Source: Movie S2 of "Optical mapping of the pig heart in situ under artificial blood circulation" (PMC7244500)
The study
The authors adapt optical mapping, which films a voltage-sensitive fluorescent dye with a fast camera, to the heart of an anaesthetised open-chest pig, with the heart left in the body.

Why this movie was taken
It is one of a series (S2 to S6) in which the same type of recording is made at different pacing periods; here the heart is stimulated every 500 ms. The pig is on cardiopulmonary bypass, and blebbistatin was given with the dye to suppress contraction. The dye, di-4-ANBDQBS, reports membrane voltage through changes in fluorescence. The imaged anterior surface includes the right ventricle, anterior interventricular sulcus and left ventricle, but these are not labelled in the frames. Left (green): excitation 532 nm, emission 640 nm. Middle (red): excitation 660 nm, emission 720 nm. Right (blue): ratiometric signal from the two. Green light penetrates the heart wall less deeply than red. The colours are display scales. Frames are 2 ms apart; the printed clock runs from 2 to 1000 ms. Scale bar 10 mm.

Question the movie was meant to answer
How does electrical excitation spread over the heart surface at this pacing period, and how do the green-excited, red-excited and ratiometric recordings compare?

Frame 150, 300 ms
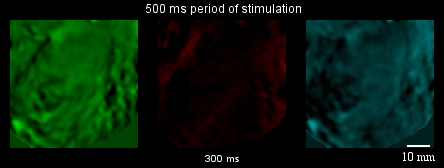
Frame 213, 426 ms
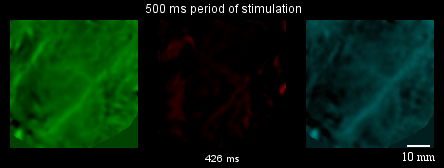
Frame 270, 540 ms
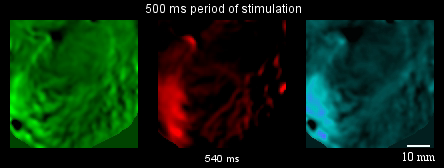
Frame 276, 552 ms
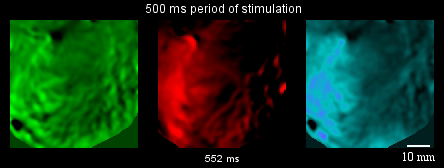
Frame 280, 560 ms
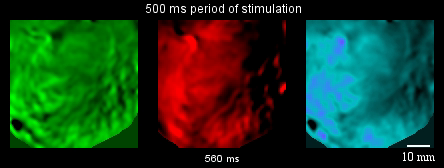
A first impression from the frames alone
The same vessel-like tree gains and loses contrast at different times in the two excitations. At 532 nm the oblique band is clearest at about 372-428 ms and fades by 458-486 ms. The 660 nm strands are barely visible at 400 ms and keep sharpening to 514 ms. In the next diastole the 532 nm band is clear at about 884-918 ms and weak at 940 ms, while the 660 nm strands rise. Pure lateral shift should tend to affect both excitations together. Blood absorbs 532 nm far more than 660 nm, so a vessel filling with blood as muscle compression is released could darken 532 nm while changing 660 nm differently. The film may therefore contain an optical record of coronary refilling within each diastole, though different depth sampling of one moving vessel remains possible.

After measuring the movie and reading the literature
Vessel pattern's opposite timing is a display effect
The vessel tree on the pig heart seems to fade in one colour while sharpening in the other, but the red recording is shown upside-down and cut off below one moment's level; with that undone, both colours mostly dim together, and whether motion or blood causes the dimming was not directly tested.

What could not be tested comes first. The movies show changes after background subtraction, so I could not measure displacement, and no file varies coronary flow or adds a blood-volume channel. The cause of the diastolic change is therefore inference; only the display effect is shown.

Between beats a branching tree, resembling the coronary tree in loading Movie S10, fades in green while it sharpens in red. On screen this is real in both diastoles: from 400 to 544 ms green contrast falls from 27.7 to -3.5 while red rises from 7.4 to 33.2.

The opposition is not biological. The dye's native action potential is negative under red excitation, yet the movie shows it bright, so red is inverted. Red is also near blank at 366 ms and clipped at zero afterwards. Inverting and clipping the green change gives the red tree. Across pixels, green and displayed red change inversely in 4 of 4 testable diastoles: -0.58 and -0.55 in S2, -0.55 and -0.56 in S3, all outside a shifted-image null. In raw light both colours mostly dim together. S4 and S6 show no such relation but have no rest interval in my windows. Inside the tree alone the S2 relation is weak (-0.15, -0.03), so pixel-level agreement is incomplete.

Residual motion is the likeliest cause of the shared change, about 70%. The relation is as strong outside the tree as overall, one component of distant texture fits both tree traces at R2 0.97-0.98 over 362-524 ms against 0.87 for random smooth curves, the ratio panel changes little at the tree, and the authors report residual motion under all conditions. Against it, over 302-524 ms the one-component fit is no better than chance, the S3 red tree falls below the chance level, and the green/red slope varies by region, even reversing at the upper-left blob. Depth sampling may contribute. Refilling remains possible: the artery ratio trace in Figure 5, with another dye, dips late where muscle traces do not. But the evidence first offered for refilling has gone.

Two cautions about the file. Red and ratio frames at 942-1000 ms copy 442-500 ms, while green does not, so my second-beat test stops at 940 ms. The two excitations were probably recorded in turn (inference), so fine lags mean little. I viewed all six main figures; the supplementary figures could not be displayed. What remains new is a caution about one movie, not a biological finding.

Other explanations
Coronary refilling: seen, both raw colours dim over the tree late in diastole, which filling with blood could also do. For: in the paper's Figure 5 the artery (Ar) ratio trace made with another dye dips below baseline after the action potential while the RV and LV ratio traces do not, so a vessel-specific late signal that ratioing does not remove is possible. Against: its stated evidence, opposite timing, is a display effect; the shared change is as strong outside the tree; tree and left-streak green/red slopes are close (-0.57, -0.52). Not tested directly. About 15% as a contributor.
Different depth sampling of one moving vessel: may explain regional slopes, the weak within-tree relation in S2, and several red strands where green has one main band. Untested. About 25% as a modifier.
Muted voltage signal over vessels: explains the dark band during the action potential (green contrast -20 to -28 at 64-184 ms) and is reported. Not needed for the change after 372 ms. About 5%.
True lag between channels: green tree contrast peaks at 324 and 820 ms, red is lowest at 362 and 844 ms, but red is clipped there and the channels were probably recorded one after another (inference). No lag can be claimed.
Bleaching or drift: against, because the green pattern returns in the second beat.

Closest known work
Nearest opened: PMC7244500 (source) reports residual motion, opposite native polarity and vessel-weakened signals. Left over: only the note that the S2 vessel timing is a display effect and that frames are copied, which is a caution about a file, not a new biological result.
PMC10952556 (opened at passages): review; ratiometry attenuates artefacts common to both signals, and absorption and scattering differences between excitations may add to motion artefacts. Same principle, no vessel pattern.
PMC3411684 (opened at passages): in vivo rat mapping with the related dye di-4-ANBDQPQ; opposite signals under blue and red, motion artefacts left despite blebbistatin. Same artefact class, no vessel contrast.
PMC4164003 (opened at passages): simulated subepicardial vessels distort the optical upstroke; no diastolic change.
PMC6224482, PMC7264405, PMC13370694 (search openings only): motion tracking or ratiometry. PMC13184369 (search opening only): MRI of cyclic intramyocardial blood volume.
Six limited searches showed no title or opening describing coronary refilling seen in two-excitation voltage mapping.

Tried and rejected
Channel lag: correlation 0.985-0.999 at every lag tried, uninformative. Motion-corrected pulsation in S10: shifts up to about 30 px and coarse sampling, unreliable. S4 and S6 windows: no rest interval. First beat-2 window used copied red frames; rerun on frames up to 940 ms. Two-component far-texture fit: random smooth curves reach 0.96-0.98 by the same fit, so no longer used as support. Kymographs: the green band drifts sideways in diastole while the red strand stays near one position; not accepted as a measured displacement, and not explained by a simple rigid shift.

